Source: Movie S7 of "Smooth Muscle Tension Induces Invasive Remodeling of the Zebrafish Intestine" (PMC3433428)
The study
The authors compare the intestines of wild-type zebrafish larvae and meltdown (mlt) mutants, which carry a mutation in the smooth muscle myosin gene myh11, and ask how the smooth muscle layer and the neighbouring epithelium affect each other.

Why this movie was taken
It is the wild-type recording in a set of wild-type and mutant movies made to examine smooth muscle behaviour. The larva is Tg(miR194:mCherry; sm22a:GFP), about 76 h post-fertilisation at the start. Green (GFP) marks smooth muscle cells; red (mCherry) marks the intestinal epithelium and also the pronephric duct. Single panel, live sagittal confocal scans, anterior to the left. In this view the intestine appears as two apposed epithelial layers with a thin smooth muscle layer around them. For time-lapse, larvae were anaesthetised with tricaine, embedded in agarose and kept at 28°C. One second of movie is stated to be 9 min of real time; the frame interval, clock and scale bar are not given.

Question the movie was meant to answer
Does the intestinal smooth muscle layer move or change shape over time at this stage, in what way, and what happens to the epithelium it surrounds?

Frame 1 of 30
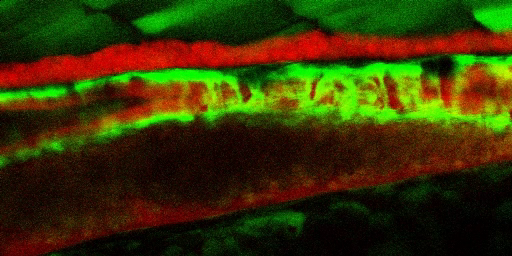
The larval intestine is an epithelial tube wrapped in a thin coat of smooth muscle, running between the pronephric duct and body-wall muscle above and what is probably the yolk extension below. Smooth muscle cells, reported by sm22a:GFP, shorten when Myh11 motors pull on actin; cells oriented around the tube should squeeze the epithelium and lumen. In zebrafish, spontaneous gut motility generally emerges around the fourth day, so at about 76 h this coat is probably still maturing. The movie asks whether normal muscle already moves or changes shape, and whether the miR194:mCherry epithelium follows or holds its form, giving the baseline for mlt mutants.

At the start, the muscle already forms nearly continuous sheets along the dorsal and ventral faces of the gut. Anteriorly the section runs through the tube, where two epithelial layers diverge around a narrow dark lumen. Farther back it probably grazes the side wall, because muscle bands cross the gut from dorsal to ventral with epithelium showing in slits between them. This suggests a circumferential coat with gaps, either between cells or between cell processes, and no clear breach of the epithelium. One frame cannot tell resting from contracted muscle.

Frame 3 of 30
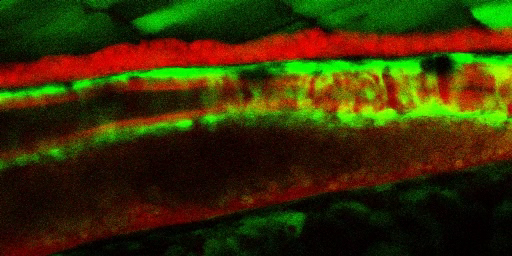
The gut widens over this interval, as a squeezed tube does when its circumferential muscle relaxes. Its two epithelial layers now lie apart around a lumen that reaches farther back, where epithelium and muscle bands filled the section before. Both walls take part: in the mid-gut the dorsal muscle rises toward the pronephric duct and closes most of the dark gap beneath it, while the ventral muscle mostly sinks; farther forward mainly the ventral wall sinks. The tube gains roughly an eighth of its height. Relaxing muscle with fluid flowing in from the anterior lumen would do this, so the movie may have opened during or just after a contraction, although that contraction itself was not recorded.

The muscle bands fade at the same time and expose more epithelium. A widening tube carries its side wall out of a fixed section, so the fading need not mean lost muscle or GFP; a sideways slip of the gut would look similar. The pronephric duct and body-wall muscle hold nearly still, which argues against drift of the whole larva. The epithelium follows its coat as continuous sheets, and no travelling constriction is visible.

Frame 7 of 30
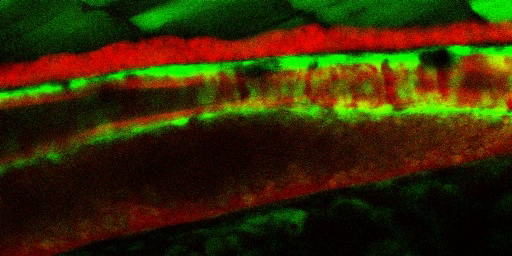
The gut wall makes no clear squeeze over this interval. Posteriorly, the dorsal and ventral muscle rise together, and the pronephric duct and the lower edge of the probable yolk extension rise gradually with them, so this part of the larva is probably straightening or drifting slightly in its mount. Tube height changes little, which argues against circumferential shortening as the cause.

A local rearrangement stands out from that shared motion. The posterior ventral muscle first forms a thick peak, then flattens quickly into a thinner, smoother strip, while a neighbouring slit exposes more epithelium. Farther back, a darker, probably luminal space becomes clearer between the epithelial layers. Muscle relaxation or slight lumen filling could do this, but so could a small sideways shift of the gut that lets the section cut deeper. Most muscle bands keep their places and the epithelium shows no breach, consistent with gentle adjustment of an intact wall.

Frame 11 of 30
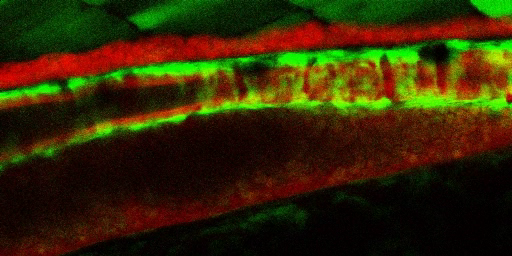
The smooth muscle coat keeps its arrangement for most of this interval, then the tube begins to narrow in the last scan. Until then, dorsal and ventral muscle rise together, tube height is steady, and the pronephric duct rises with them, so this part is shared drift. In the last scan the ventral muscle and epithelium climb while the dorsal muscle stops rising. Anterior gut and mid-gut each lose about a twentieth of their height, and the open anterior lumen becomes slightly shallower. Circumferential muscle beginning to shorten could do this; so could a section moving off the tube's axis, which the dimming pronephric duct makes plausible.

The ventral muscle also becomes thinner and smoother. The ragged underside of the muscle in the middle of the gut tightens into a narrow strip, mostly by the third scan. Farther back, fine strands running along the gut become clearer in the last two scans. They could be elongated muscle cells or processes drawn straight, or longitudinally oriented muscle coming into the section. The epithelial slits between muscle bands stay in register, as does the dark gap in the dorsal muscle, perhaps an unlabelled or pigmented cell. The epithelium therefore moves with its coat, without a travelling constriction.

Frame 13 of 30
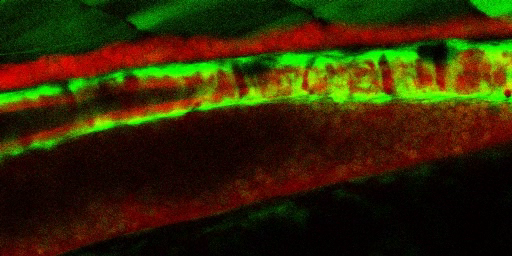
The gut now narrows along its visible length while its muscle coat stays attached: the ventral muscle and epithelium rise toward the dorsal wall, in two similar steps, and the lumen between them becomes shallower. Anterior gut and mid-gut each lose about an eighth of their height. Unlike the earlier shared drift, the dorsal muscle moves little and the body-wall muscle and anterior yolk boundary hold nearly still, so whole-larva movement within the section cannot explain it.

Circumferential muscle shortening through Myh11 is one candidate. The ventral muscle also becomes thicker and more continuous, and the epithelium above it looks slightly thicker, as expected if a narrowing tube compacts its wall. Lumen fluid moving elsewhere could do the same. However, the pronephric duct dims over the same scans, so the section is probably also shifting gradually relative to the larva, and cutting nearer the gut's side wall would shorten its apparent height. Muscle bands strengthen farther back, the reverse of their early fading, as either process predicts. Both may contribute. The epithelial slits keep their places and both layers stay continuous, with no local constriction ring.

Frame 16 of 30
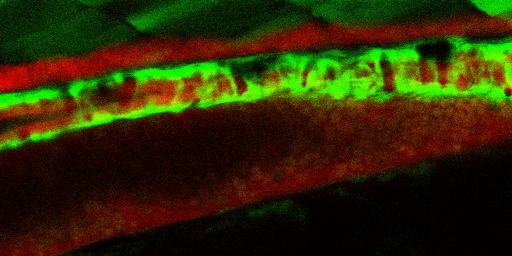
The gut keeps narrowing gradually, then tightens abruptly along much of its length in the last scan. At first the ventral muscle and epithelium climb step by step. In the last scan both walls move inward in the mid-gut: the bright dorsal muscle pulls away from the pronephric duct, leaving a dim gap spanned by fine strands, and the ventral muscle rises, so this stretch loses about a tenth of its height at once. Anteriorly the lumen shrinks to a shallow slit, and just behind it epithelium fills most of the lumen. Muscle bands spread over the mid-gut in that same scan and cover epithelium.

These changes together suit a brief, coordinated shortening of circumferential muscle. A tube that shrinks toward its axis also brings its near side wall into a fixed section, so the added muscle signal need not mean new cells, stronger GFP expression or a sideways slip. The pronephric duct does become thinner and dimmer, but gradually, and neither it nor the body-wall muscle jumps in the last scan. Slow sideways drift can therefore explain part of the gradual narrowing, but the abrupt step belongs to the gut itself. A slip of the gut alone remains possible. The slits and dark dorsal gap stay in register, so coat and epithelium move together, with no propagating ring.

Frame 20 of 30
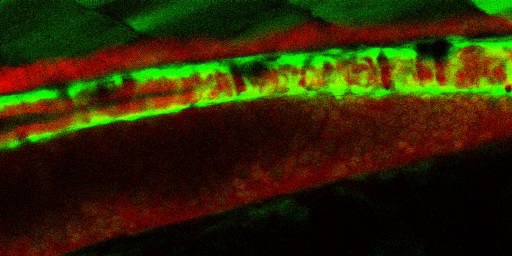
The gut eases abruptly, reversing the sudden tightening but not the slower narrowing. Almost all of this happens in the first scan, after which the wall nearly settles. Just behind the anterior lumen, a thin dark line, probably lumen, again separates dorsal from ventral epithelium. In the mid-gut the muscle bands fade, more miR194:mCherry epithelium shows between them, and the dorsal and ventral muscle move slightly apart again, regaining about half of the height just lost. Relaxing circumferential muscle would produce all of these together. The pronephric duct and body-wall muscle make no matching jump, so the section did not suddenly move through the whole larva; a slip of the gut alone would look similar. The speed rules against muscle cells or GFP being gained and lost.

The tube stays much narrower than before its gradual narrowing, with the walls still close together. Because the pronephric duct also stays dim, an off-centre section explains part of this. It probably does not explain all: a section far enough from the axis to shorten a round tube this much should miss its lumen, yet a slit of lumen remains between the epithelial layers. Sustained muscle tone or lumen emptying may account for the rest. The slits and dark dorsal gap keep their places, the epithelium shows no breach, and no constriction travels along it.

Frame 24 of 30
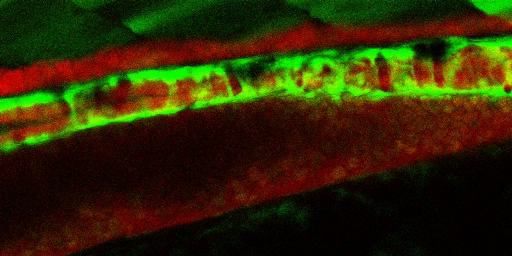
The gut wall stays almost still for three scans, then tightens abruptly again in the last one, as it did once before. Beside the anterior break in the dorsal muscle, a slender sm22a:GFP strand, previously only a faint downward tip, now runs around to the ventral muscle. This directly supports circumferentially oriented cells or processes; in older larvae, single circular muscle cells are ribbon-shaped with tapered ends (PMC8821699). Completing that strand by growth in one scan is unlikely, since bands also strengthen in the mid-gut at the same moment.

The epithelium closes over the dark lumen line behind the strand, and the anterior lumen shrinks to a slit. In the mid-gut, dorsal and ventral muscle draw together by about a twentieth, the dorsal muscle again pulling away from the pronephric duct; anteriorly the outer walls move less. The duct and body-wall muscle do not jump, so the event belongs to the gut. A brief, weak shortening of circumferential muscle fits the inward walls, closing lumen and side wall entering the section together. A sideways slip of the gut could add to it, especially anteriorly where the outline barely narrows. No ring travels along the tube, the slits keep their places and the epithelium remains unbroken.

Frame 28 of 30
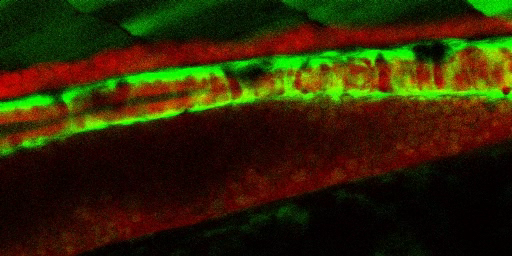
The gut eases again in the first scan, and its two epithelial layers part around the lumen. The circumferential sm22a:GFP strand loses its middle and a dark lumen line reappears behind it, so the tightening just before was caught in a single scan. Over the next scans this line lengthens and darkens toward the mid-gut, while muscle bands there thin to expose epithelium. The strand's brief passage means the same muscle cell or process probably entered and left the section, with no cell broken or lost.

The mid-gut widens gradually by about a twentieth as its ventral muscle sinks, consistent with relaxing circumferential muscle or returning lumen fluid. Anteriorly, dorsal muscle, ventral muscle and pronephric duct all settle together by a similar amount, so tube height barely changes there and that part is shared drift. The quick opening, against neighbours that make no such jump, suggests reversible gut motility, possibly from immature muscle activity, though no ring of contraction is seen and a slip of the gut is not excluded. The epithelium follows its coat and stays continuous throughout.

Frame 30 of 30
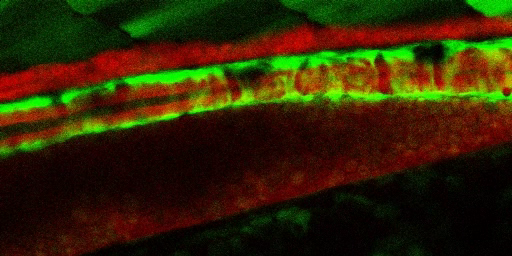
The gut finishes opening in this section, and its lumen now runs uninterrupted from the anterior end toward the mid-gut. The faint sm22a:GFP bridge that still crossed it is almost gone by the first scan, leaving a dorsal stub and a ventral patch, and the last scan clears the slit further. The ventral muscle drops slightly first. The anterior dorsal muscle and pronephric duct then settle a little with it, so tube height barely changes. The duct also brightens farther back, so this last step is mostly shared drift, with the section probably passing deeper through the larva.

In the mid-gut, the ragged ventral muscle smooths into a narrow strip, through slight cell reshaping or a change of plane. The epithelial slits keep their places and both layers stay continuous. Across the movie, normal muscle and epithelium move together. Two abrupt tightenings each eased by the next scan, and the opening scans looked like a similar release, which suggests brief contractions. The slower narrowing persists to the end. No travelling constriction appears, but sparse sampling could hide one.

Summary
The larval gut is an epithelial tube in a thin smooth muscle coat. Circumferential muscle cells or processes cross its sides, and shortening through Myh11 should squeeze epithelium and lumen. Without a stated frame rate, times can only be given as frame numbers.

Between frames 1 and 3 the gut widened by roughly an eighth, both walls moving apart in the mid-gut, as if a squeeze were being released. To frame 10 it mostly drifted with its neighbours while the ventral muscle smoothed. From 11 to 16 the whole visible tube narrowed by about a quarter. On top of this slow change came two abrupt events, at frames 16 and 24: within one scan the muscle bands spread over the epithelium, the lumen closed behind the anterior gut, and the mid-gut walls drew inward by about a tenth and a twentieth. Each eased largely in the next scan. The slower narrowing lasted to frame 30. Both epithelial layers stayed continuous.

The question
The muscle layer does move and change shape, in two ways. It tightens briefly and reversibly (frames 16 and 24, and probably just before frame 2), and it settles into a narrower tube from frame 11 onward. The epithelium follows its coat, closes and reopens its lumen, and shows no breach or invasive outgrowth.

The brief events probably reflect muscle contraction: walls, lumen and side bands change together, while pronephric duct and body-wall muscle make no jump. A tube shrinking toward its axis would itself bring its side wall into the section. Nothing here reports force or calcium, so a sideways slip of the gut remains possible. The slow narrowing is less certain, because the duct dimmed over the same scans and the section probably moved off-centre. No constriction ring travels along the gut or stays in place, whereas in the companion mlt movie at this stage the gut is held in persistent bulges and constrictions. In older larvae, calcium events in circular muscle last about 40 s (PMC8821699), so scans taken far apart could catch one event singly and miss others. Gut contractions have been filmed under tricaine (PMC4892660), so the anaesthetic need not abolish them.

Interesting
First, the gut tightened and released abruptly at least twice along much of its length. This could be early, uncoordinated motility before regular peristalsis; erratic contraction waves are reported from about three days (PMC7859111). I am moderately confident of contraction, not of its rhythm. Imaging every few seconds with a smooth muscle calcium reporter would test it.

Second, the tube stays narrow after its lumen returns to view. An off-centre section explains part, but one far enough off to shorten a round tube this much should miss the lumen, which is still visible. Some sustained tone or fluid loss is therefore likely; my confidence is low to moderate. Time-lapse volumes with a lumen dye, with and without acute myosin inhibition, would measure diameter and fluid separately.

Third, the epithelial slits between muscle bands, and the dark dorsal gaps, keep their order throughout. They could be stable spaces in an incomplete coat, or places occupied by unlabelled cells such as pigment cells or enteric neurons. I am confident that they persist, unsure what they are. Membrane and neuronal markers with brightfield imaging would identify them.

Fourth, fine sm22a:GFP strands run lengthwise along the ventral muscle (frames 11 and 20). They might be early longitudinal muscle, or circumferential cells seen edge-on. My confidence is low. Mosaic labelling of single muscle cells in three dimensions would show their orientation.

